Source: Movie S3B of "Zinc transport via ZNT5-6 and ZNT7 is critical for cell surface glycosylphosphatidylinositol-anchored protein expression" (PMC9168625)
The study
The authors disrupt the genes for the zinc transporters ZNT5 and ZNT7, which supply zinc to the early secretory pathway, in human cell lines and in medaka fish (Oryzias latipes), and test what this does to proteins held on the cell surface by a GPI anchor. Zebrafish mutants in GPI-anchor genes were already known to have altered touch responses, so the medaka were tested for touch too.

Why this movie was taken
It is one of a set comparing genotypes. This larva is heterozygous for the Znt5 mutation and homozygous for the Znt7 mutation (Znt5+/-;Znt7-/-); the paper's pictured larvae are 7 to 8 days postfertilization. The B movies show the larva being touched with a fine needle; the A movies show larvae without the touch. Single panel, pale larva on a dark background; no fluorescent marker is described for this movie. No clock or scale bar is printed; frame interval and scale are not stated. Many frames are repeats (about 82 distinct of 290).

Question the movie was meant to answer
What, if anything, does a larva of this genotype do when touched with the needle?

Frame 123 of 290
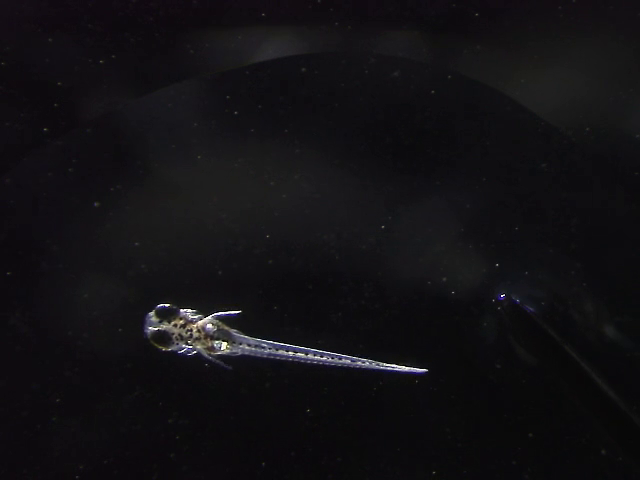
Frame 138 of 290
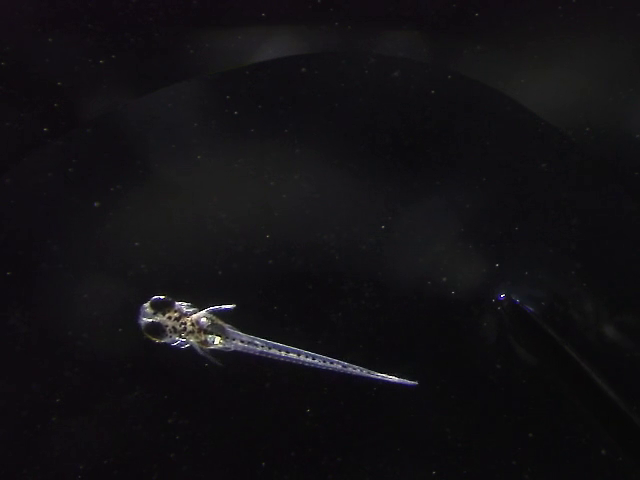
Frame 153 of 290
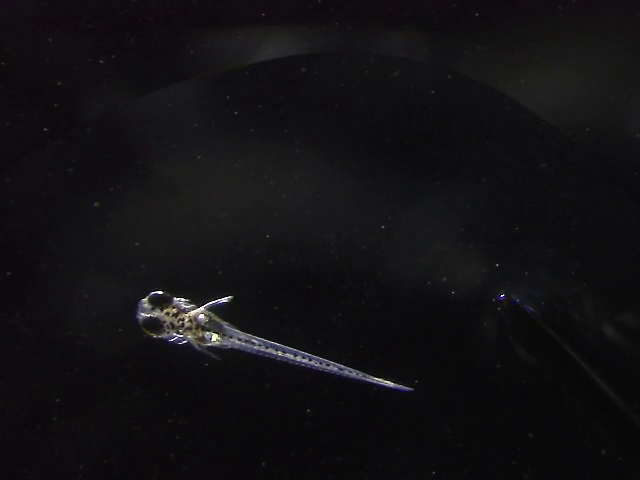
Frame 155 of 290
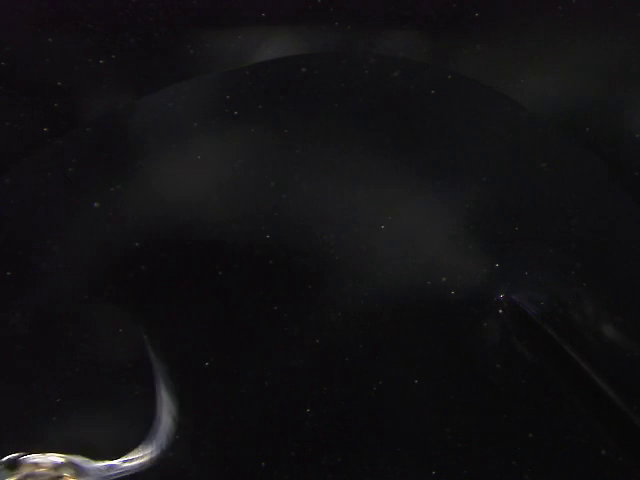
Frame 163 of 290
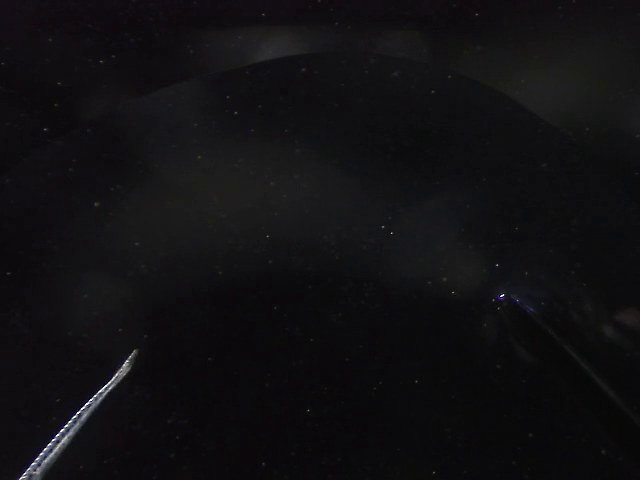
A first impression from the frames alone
The burst without visible contact carries the larva farther and turns it more than the touch-evoked escape. Seen: the head travels about two-fifths of a body length between frames 83 and 90, then loses some of this by slipping backward, and the body axis by frame 110 is within a few degrees of its pre-touch axis. Between frames 153 and 155 the larva moves about two-thirds of a body length with the needle still and distant, and by frame 163 the tail axis is about 65 degrees to the left of the earlier heading. If the hidden body is straight, the head has moved about one body length. Inference: touch of this strength may recruit less axial drive than the larva can produce, or the second burst may be a delayed second phase of the escape. A spontaneous turn that happens to be larger is equally possible. This matters for scoring: swim distance in this genotype may be limited by stimulus or sensory drive rather than by muscle.

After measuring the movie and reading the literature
Later swim outran the touch escape, once
In one mutant medaka larva, a swim burst about two seconds after a needle touched its tail carried it two to three times as far as the touch escape and turned it far more, but untouched larvae in two of three other movies make turns as large, so it is probably ordinary variation.

The cause cannot be tested here: that needs many larvae, calibrated touches and high-speed video. What can be tested is the movement itself, in one larva and one pair of bursts.

A larva touched on the tail should swim away. This Znt5+/-;Znt7-/- medaka does, but not far. After the needle overlaps its tail tip at frame 70, it darts between frames 83 and 90. Its snout moves 0.44 body length, slips back to 0.32, and by frame 110 its axis is within about 2 degrees of where it began. About two seconds later, between frames 150 and 155, it bursts again with the needle and background still. The tail tip moves 0.95 body length and the axis turns about 63 degrees. The head is hidden, but smooth bends up to 120 degrees still give 0.86 to 1.06 body length. Frame repeats are regular, so no splice explains it. The observation stands, 1 of 1.

Is it unusual? In turning, no. The untouched larva of the same genotype (S3A) turns 60 degrees or more in 3 of 4 bursts, and in 2 of 4 travels about 0.6 body length. In quickness the control goes the other way: 0 of 4 S3A bursts covers 0.68 body length in one sampling interval, as this larva did; their maximum is 0.37. The untouched S2A larva does so, up to 1.10, but has another genotype. WT S1A shows only gentle swimming while trackable. A bout still aroused by the touch therefore remains possible.

The small first escape has ordinary candidate causes, none tested. Posterior sensory stimulation gives smaller turns in young zebrafish (PMC4904276), though the S2B larva turned about 112 degrees after a caudal touch. The tail end stays at the needle in frame 88, so slight pinning is possible, but occlusion looks the same. A weak touch may give a variable long-latency startle (PMC3281131). With one touch per genotype, the larger escapes in S1B and S2B say little about genotype.

So the idea that touch recruits submaximal drive is undecided. The narrower reading, that this larva could move farther than its touch escape did, is seen.

The paper says such larvae 'sharply swam away'. Figure 6H ends at 3 s, before the second burst, and the supplement adds only titles. What remains new is one modest example showing that distance after a single uncalibrated touch is a poor measure of motor ability.

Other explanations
1. Restraint of the first burst by the needle. For: needle overlaps the tip from frame 70, and in frame 88 the tail end stays at the needle while the trunk is blurred. Against: occlusion looks the same; a tail tip may stay put passively; depth unknown. About 30% as a contributor.
2. Weak, long-latency startle. For: overlap to movement is 13-18 file frames, about 0.4-0.6 s; weaker stimuli give long-latency, less stereotyped C-bends in zebrafish (PMC3281131). Against: overlap is not proven contact; S2B overlaps similarly long yet turns strongly. About 30% as a contributor.
3. Delayed second phase or sensitised bout. For: it follows touch by about 65 file frames, about 2.2 s, and is quicker than any S3A burst. Against: S3A has repeated bouts without touch; no pre-touch burst in this larva to compare. About 25%.
4. Genotype-specific weak touch drive. For: S2B touch escape travels about 0.9 BL and turns about 112 deg; WT S1B leaves view within one or two intervals. Against: 1 touch per genotype, sites and posture differ; authors call S3B a sharp swim away. About 5%.
5. Artefact (dish bump, needle motion, splice, hidden bend): about 2%.
Contributors overlap, so figures need not sum to 100.

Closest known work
Nearest: PMC4904276 (opened, passages), zebrafish 30-34 hpf: more posterior Rohon-Beard stimulation gives smaller turns. Same: small net turn after a caudal stimulus. Differs: species, age, head-fixed optogenetics, no later burst. S2B here does not follow the pattern.
PMC9168625 (source, opened): same movie; touch escape reported, later burst not.
PMC3281131 (opened, passages): zebrafish short- and long-latency startle; weaker stimuli give less stereotyped responses; unstimulated larvae use slow swims and routine turns. Differs: there the unstimulated class is the milder one, opposite to this pair.
PMC12237402 (opened, passages): medaka larvae swim continuously during hunting; no touch.
PMC6449028 (abstract only): touch C-start habituation in zebrafish.
Left as new: one untouched burst larger than the preceding touch escape in one medaka larva; no searched paper reports that comparison.

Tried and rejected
Peak speed: rejected, one or two samples per burst. Splice: rejected by regular duplicates. Needle or dish movement: rejected with a positive control; needle registration before frame 103 failed because of moving highlights and was not used. Bent hidden body: rejected, 0.86-1.06 BL. WT S1B distance: not measured, the needle dominates segmentation. Claim that same-genotype untouched bursts equal the second burst in quickness: tested and not supported (0 of 4), so the likelihood was lowered.

